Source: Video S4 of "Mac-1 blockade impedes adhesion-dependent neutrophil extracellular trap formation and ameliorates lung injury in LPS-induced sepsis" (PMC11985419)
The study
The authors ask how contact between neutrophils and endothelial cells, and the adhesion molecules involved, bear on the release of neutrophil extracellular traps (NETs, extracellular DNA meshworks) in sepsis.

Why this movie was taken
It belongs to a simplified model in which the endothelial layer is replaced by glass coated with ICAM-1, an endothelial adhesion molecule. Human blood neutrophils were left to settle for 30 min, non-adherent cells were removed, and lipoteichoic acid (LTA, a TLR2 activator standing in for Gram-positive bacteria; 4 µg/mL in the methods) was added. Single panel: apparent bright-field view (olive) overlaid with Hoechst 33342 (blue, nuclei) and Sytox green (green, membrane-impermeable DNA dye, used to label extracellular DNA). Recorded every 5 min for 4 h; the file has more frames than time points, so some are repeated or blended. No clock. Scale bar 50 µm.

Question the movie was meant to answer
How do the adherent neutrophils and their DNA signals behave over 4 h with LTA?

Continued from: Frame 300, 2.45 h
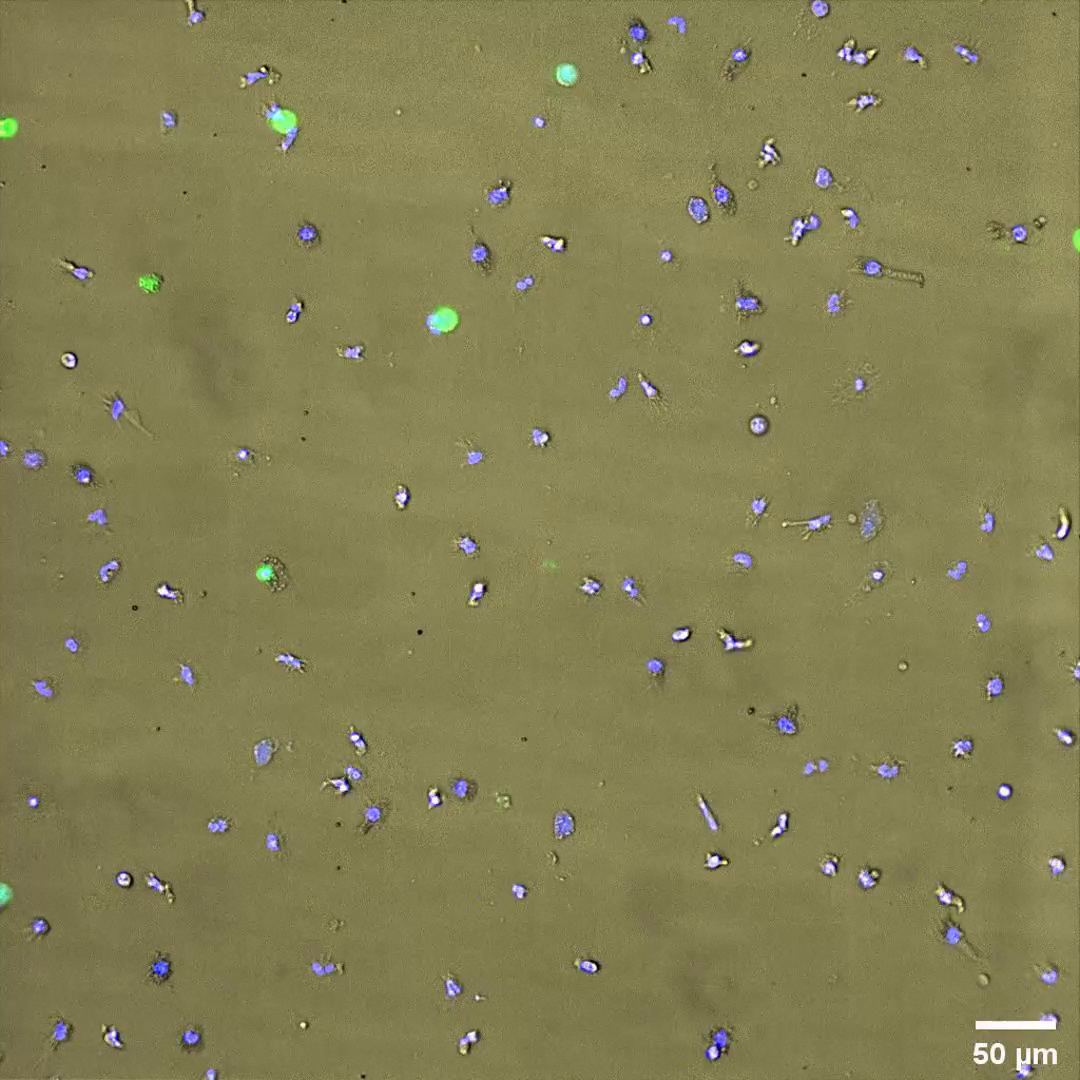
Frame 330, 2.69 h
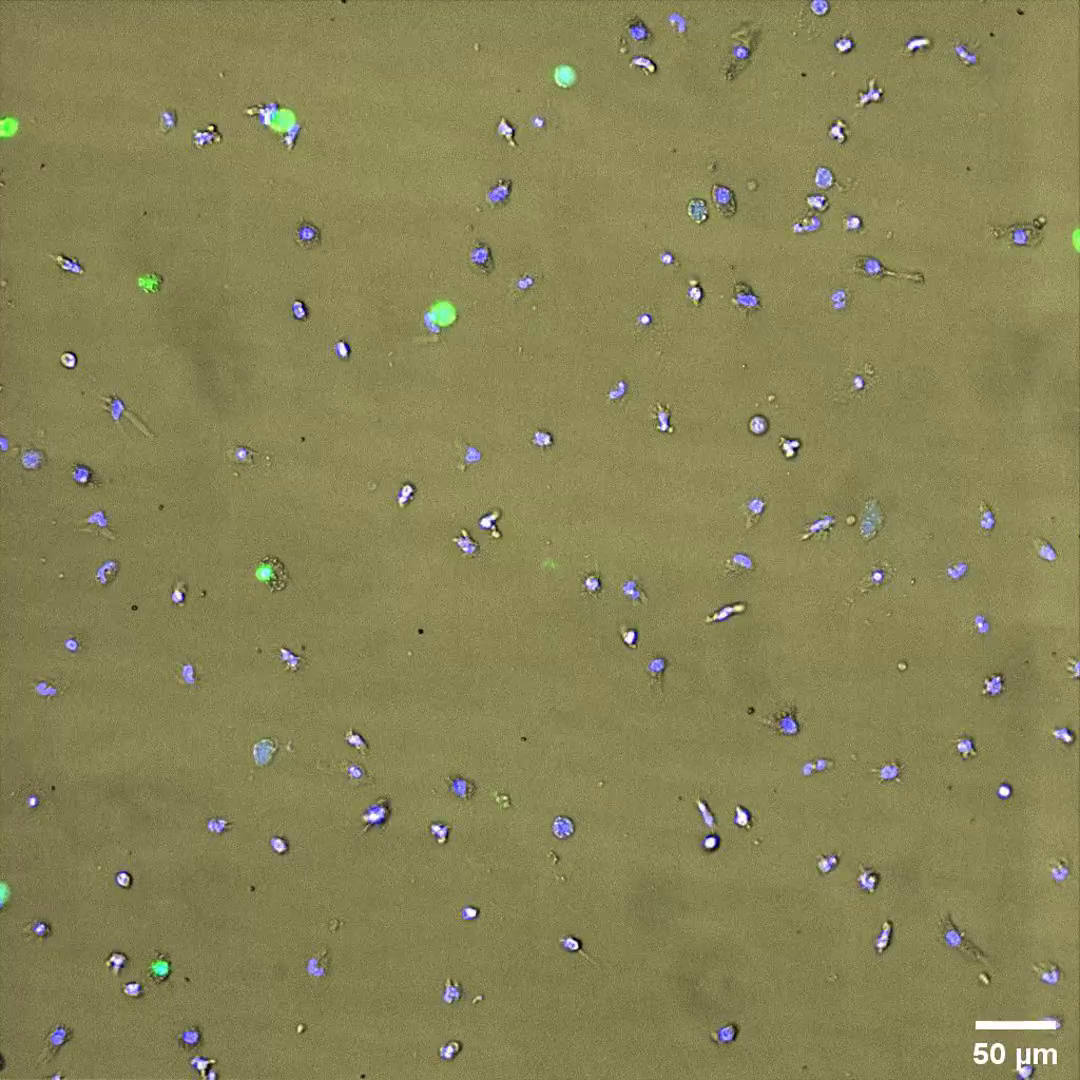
Several adherent neutrophils now lose their membrane barrier within about 15 min, the first cluster of such changes in this field. Three had already developed broad, pale or speckled nuclei: the lower-left cell watched since 1.96 h, the granular cell right of mid-field and one upper-right cell that broadened only about 10 min earlier. All three take on faint Sytox across the broadened DNA, while neighbouring nuclei exclude it. Simple nuclear flattening no longer explains these cells well; decondensation followed by permeabilisation does, the order known for lytic NET formation (PMC6138659) and the order PMA-treated neutrophils follow in the study's companion recording, though necrosis could look similar. Their DNA stays within the cell outline, so release is not shown. The second upper-right cell and the one at the top edge have broad nuclei but essentially no Sytox yet.

Another cell, near the lower-left corner, becomes strongly Sytox-positive by 2.57 h with its nucleus still compact, which fits necrosis or late apoptosis better. The oval lower mid-field cell rounds but excludes Sytox.

Most neutrophils remain intact and some keep crawling, so the response is patchy. Ageing on ICAM-1 alone is unlikely to explain it: no such cluster appears by this time in the unstimulated recording, though that is only one field.

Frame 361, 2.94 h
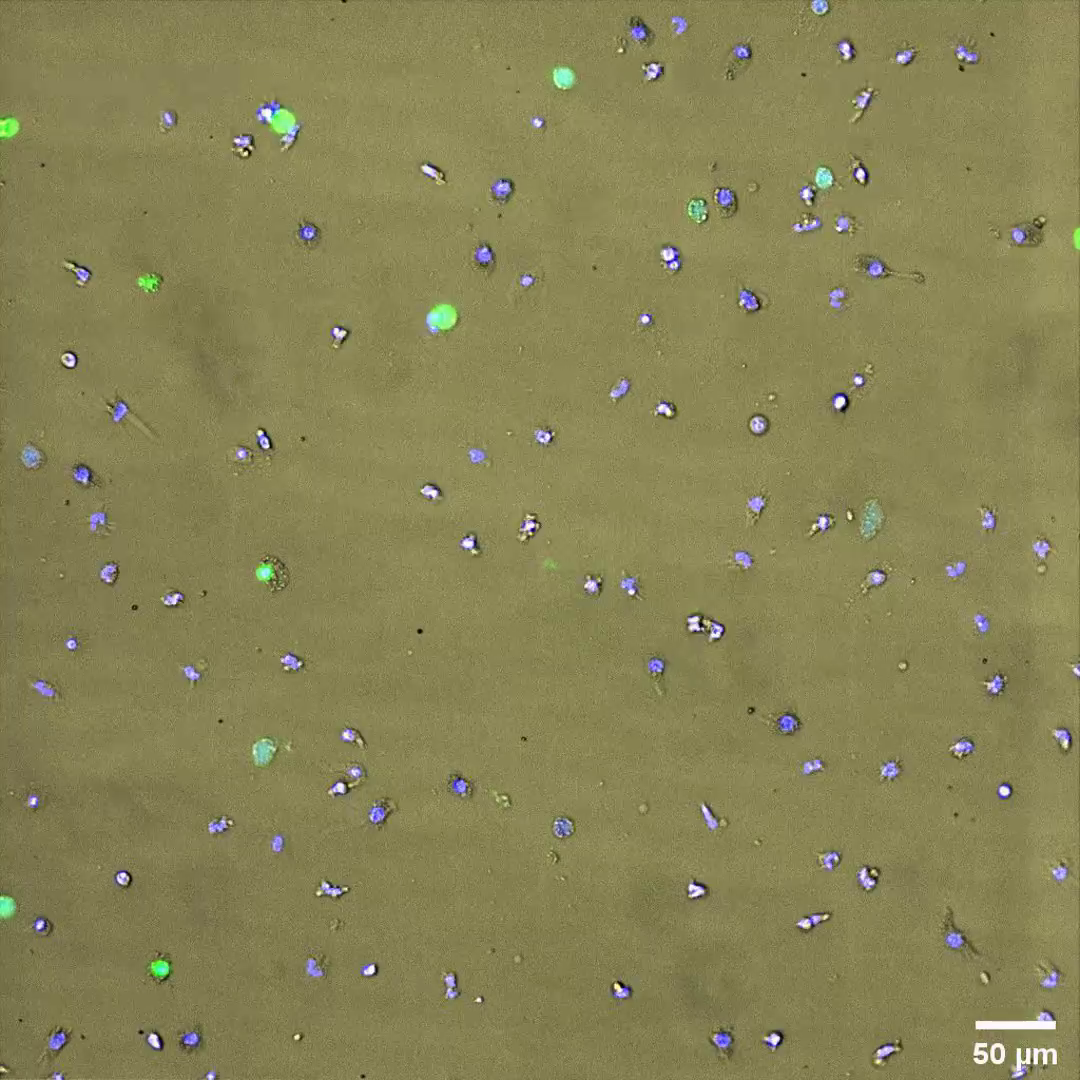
More adherent neutrophils are now following the same sequence: the nucleus broadens first, then the membrane lets Sytox in. The second upper-right cell, broad and pale but largely Sytox-negative at 2.69 h, becomes clearly positive from about 2.81 h. The left-edge cell, whose nucleus widened about 45 min earlier, now takes on faint Sytox too, as does the round cell at the top edge. The cells permeabilised by 2.69 h persist; the upper-right and lower-left ones brighten, probably as more dye reaches loosened chromatin. All this DNA stays within the cell outlines, so lytic NET formation stalled before release and necrosis both remain possible. In the oval lower mid-field cell the Hoechst signal dims, but Sytox entry is not yet clear.

Most neutrophils remain intact, and a minority are mobile. One probably travels about 70 µm in 10 min to a Sytox-positive body at the left edge; after it leaves, the body has shifted about 9 µm, again suggesting loose attachment rather than engulfment. The entry of Sytox remains cell by cell, not a synchronous wave, and comes more spread out in time than the nuclear broadening did.

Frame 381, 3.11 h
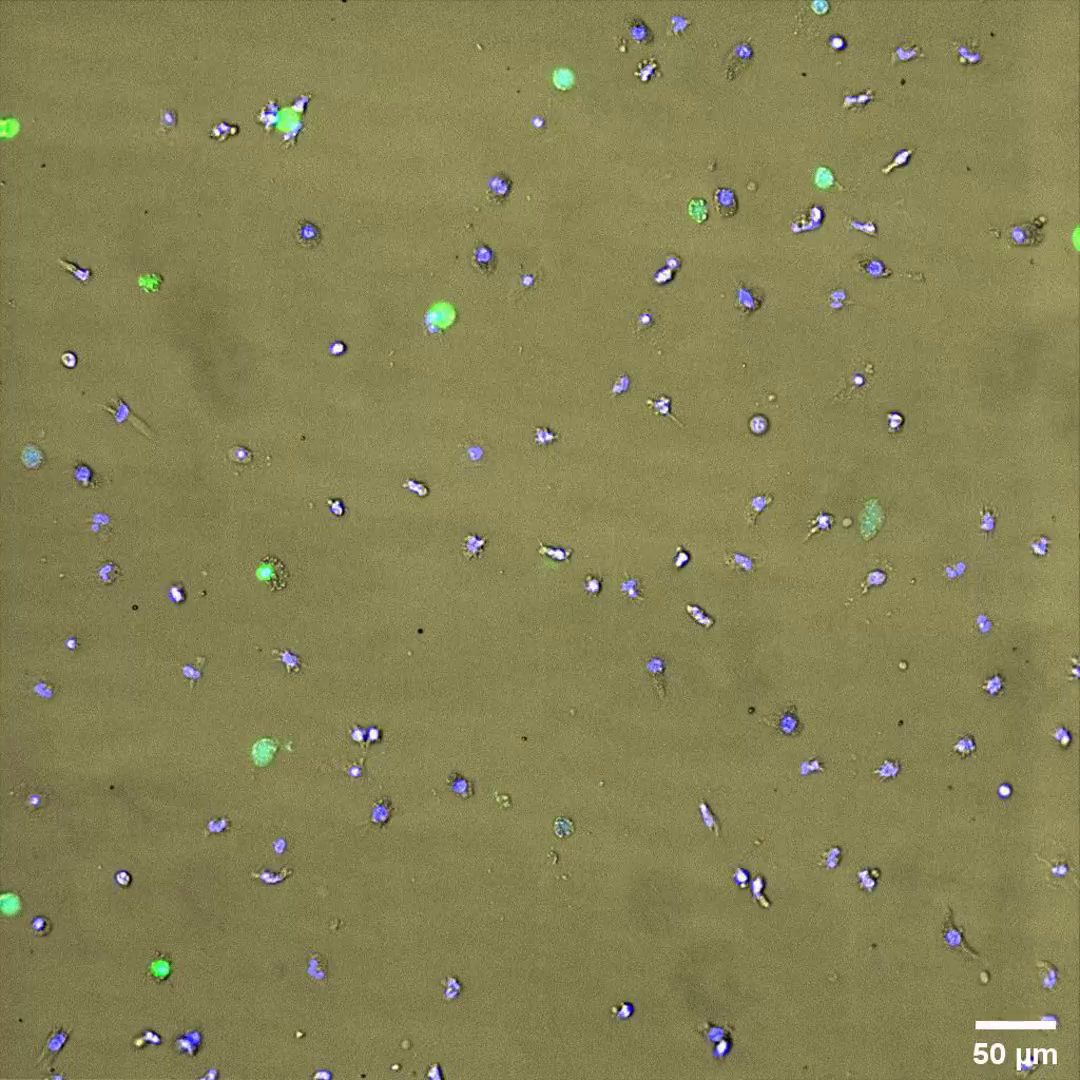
The cells that already lost their barrier keep taking up Sytox, while lysis has not spread to the neutrophils around them. The upper-right, lower-left and top-edge permeabilised cells brighten again, fitting more dye reaching loosened chromatin. The oval lower mid-field cell, Sytox-negative until now, gains a faint tint over its broad nucleus, probably early entry after about 40 min of decondensation. Right of mid-field, a small tailed cell's compact nucleus gradually broadens and pales with Sytox still out, so another cell may be starting the sequence. A small fragment beside the lower-left cell also looks faintly Sytox-positive. It could be leaked DNA or stained debris; no strands or halo show release.

Neutrophils gather around the brightest Sytox body, where a third now arrives, and the body shifts about 3 µm. Another neutrophil stretches towards the old mid-field smear and lies against it, leaving the smear in place. Both could be attraction to debris or chance encounters; engulfment is not shown.

The touching pair right of mid-field separates, probably by about 40 µm.

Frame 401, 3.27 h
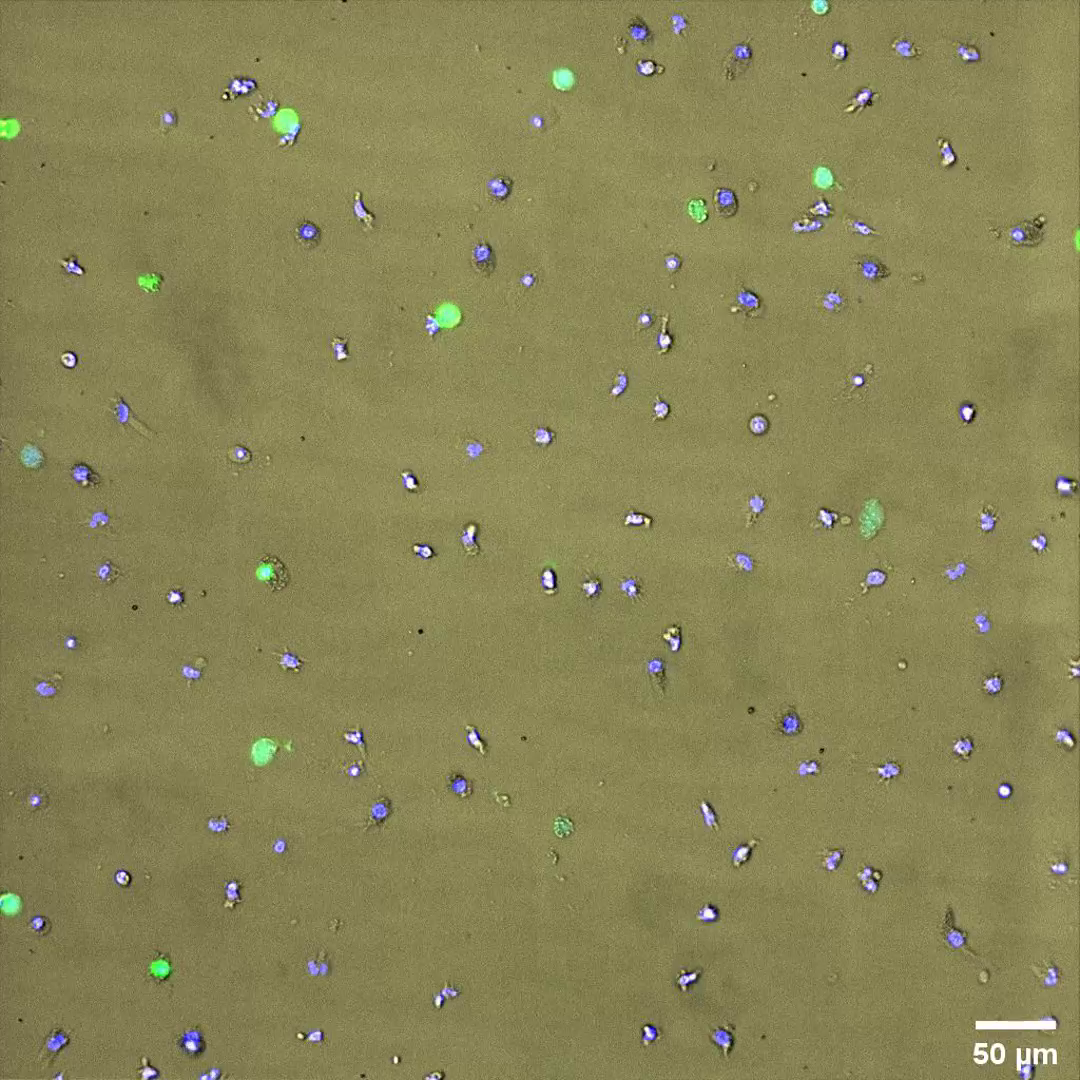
The oval lower mid-field neutrophil now clearly takes up Sytox across its broad, speckled DNA, so its faint tint at 3.11 h was the start of membrane failure. That fits its earlier nuclear broadening, with dye probably reaching loosened chromatin. The large permeabilised cell right of mid-field also stains more strongly. Neither these nor the other permeabilised cells show strands or a halo, so NET release is still not shown, and no further adherent cell lets dye in. The small tailed cell right of mid-field broadens its nucleus a little more but remains Sytox-negative.

Intact neutrophils keep trading partners. One leaves the group around the brightest Sytox body, probably covering about 40 µm in one sampling step; others linger nearby without visible engulfment. A second body parts slightly from its neighbour, whose nucleus is intact. The lower-left refractile pair separates, one probably migrating about 65 µm in 10 min. At the old mid-field smear, the neutrophil crawls across and past it, but the smear stays where it was, so the cell neither drags nor takes up the material visibly; its own nucleus excludes Sytox.

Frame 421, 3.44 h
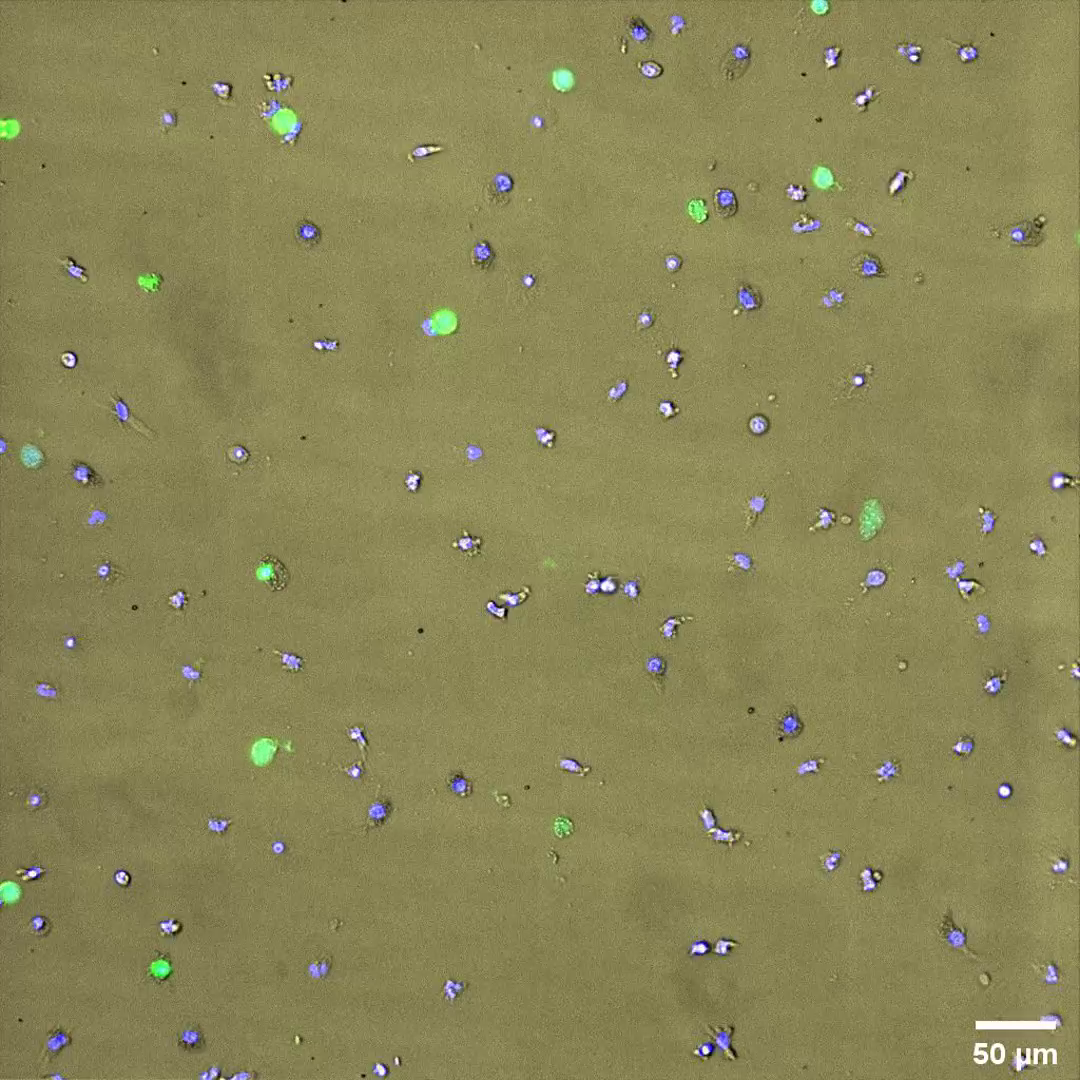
The neutrophils remain split into a small permeabilised group, a large anchored group with intact nuclei and a mobile minority, and no further adherent cell visibly lets Sytox in. The oval lower mid-field cell stains slightly more strongly, probably as more dye reaches its loosened chromatin. Neither it nor the other permeabilised cells show new strands or a halo, and the fragment beside the lower-left cell has not spread, so NET release is still not shown.

The neutrophil that crossed the old mid-field smear has moved off, leaving the faint Sytox signal behind, so its visit was only a passing contact. At the lower left edge, a migrant arrives beside a Sytox-positive body, which shifts about 7 µm, probably nudged or pulled by it. Another body returns against its intact neighbour.

Refractile cells form several new close pairs and a row of three, probably another passing set of contacts, since earlier ones separated and these nuclei exclude Sytox.

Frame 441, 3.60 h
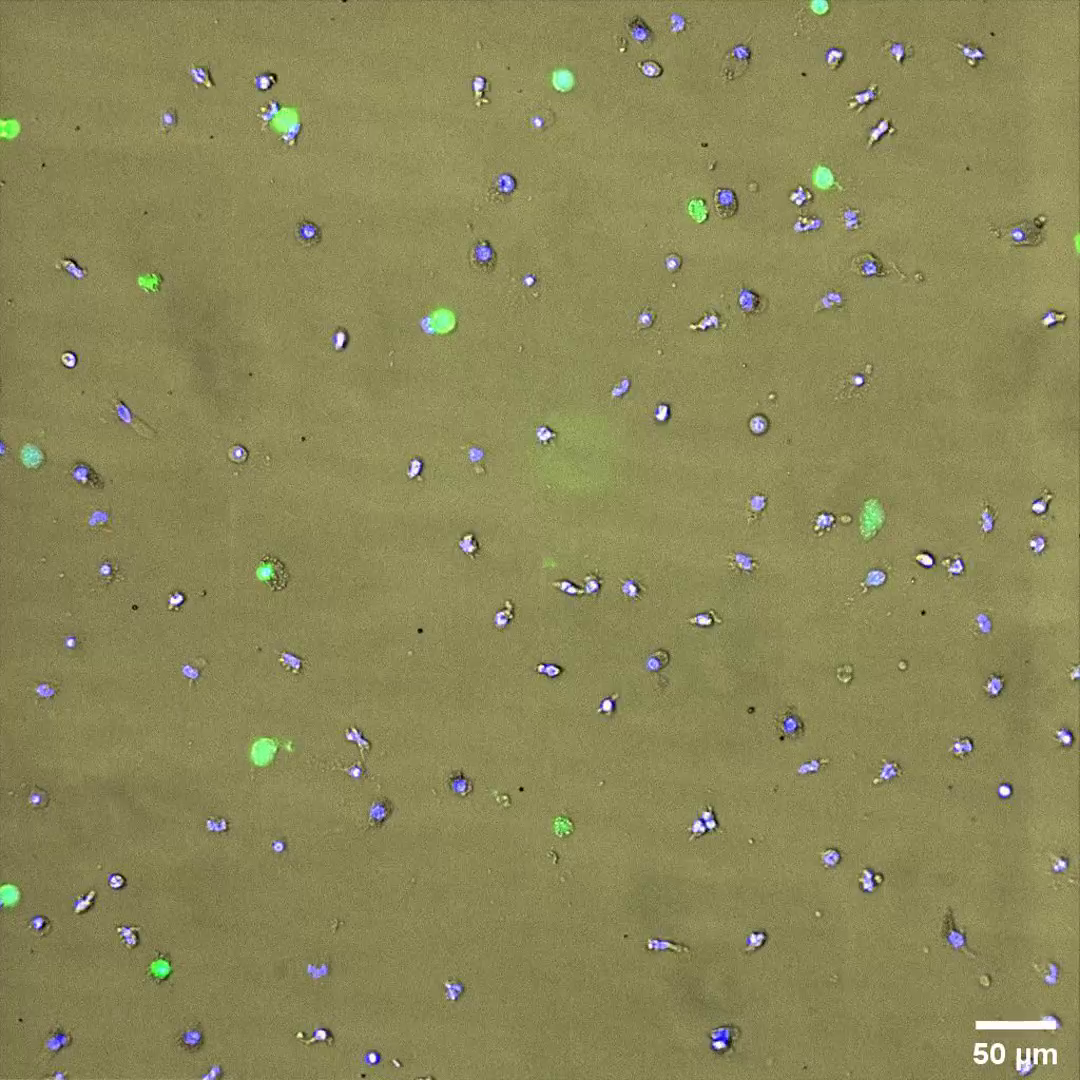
A broad, faint Sytox haze now appears mid-field, but it is probably floating DNA or an out-of-focus dead cell rather than a NET from an attached neutrophil. The patch is about 55 µm wide, appears in one sampling step over bare ICAM-1, and has no swelling or lysing cell beneath it; the neutrophil at its rim keeps a compact, Sytox-negative nucleus. A NET cloud released out of view cannot be excluded, and persistence would favour attached material.

The known permeabilised cells still release no strands. Right of mid-field, a smooth, tailed cell with a broad nucleus looks slightly paler, with perhaps a trace of Sytox; this could be early membrane failure, but is too weak to call.

The close contacts noted at 3.44 h again prove brief: one lower pair separates to about 55 µm, the row of three loosens, and migrants leave two Sytox-positive bodies. A nearby cell keeps its compact nucleus while reshaping a thin, ring-like skirt, probably as its adhesions turn over.

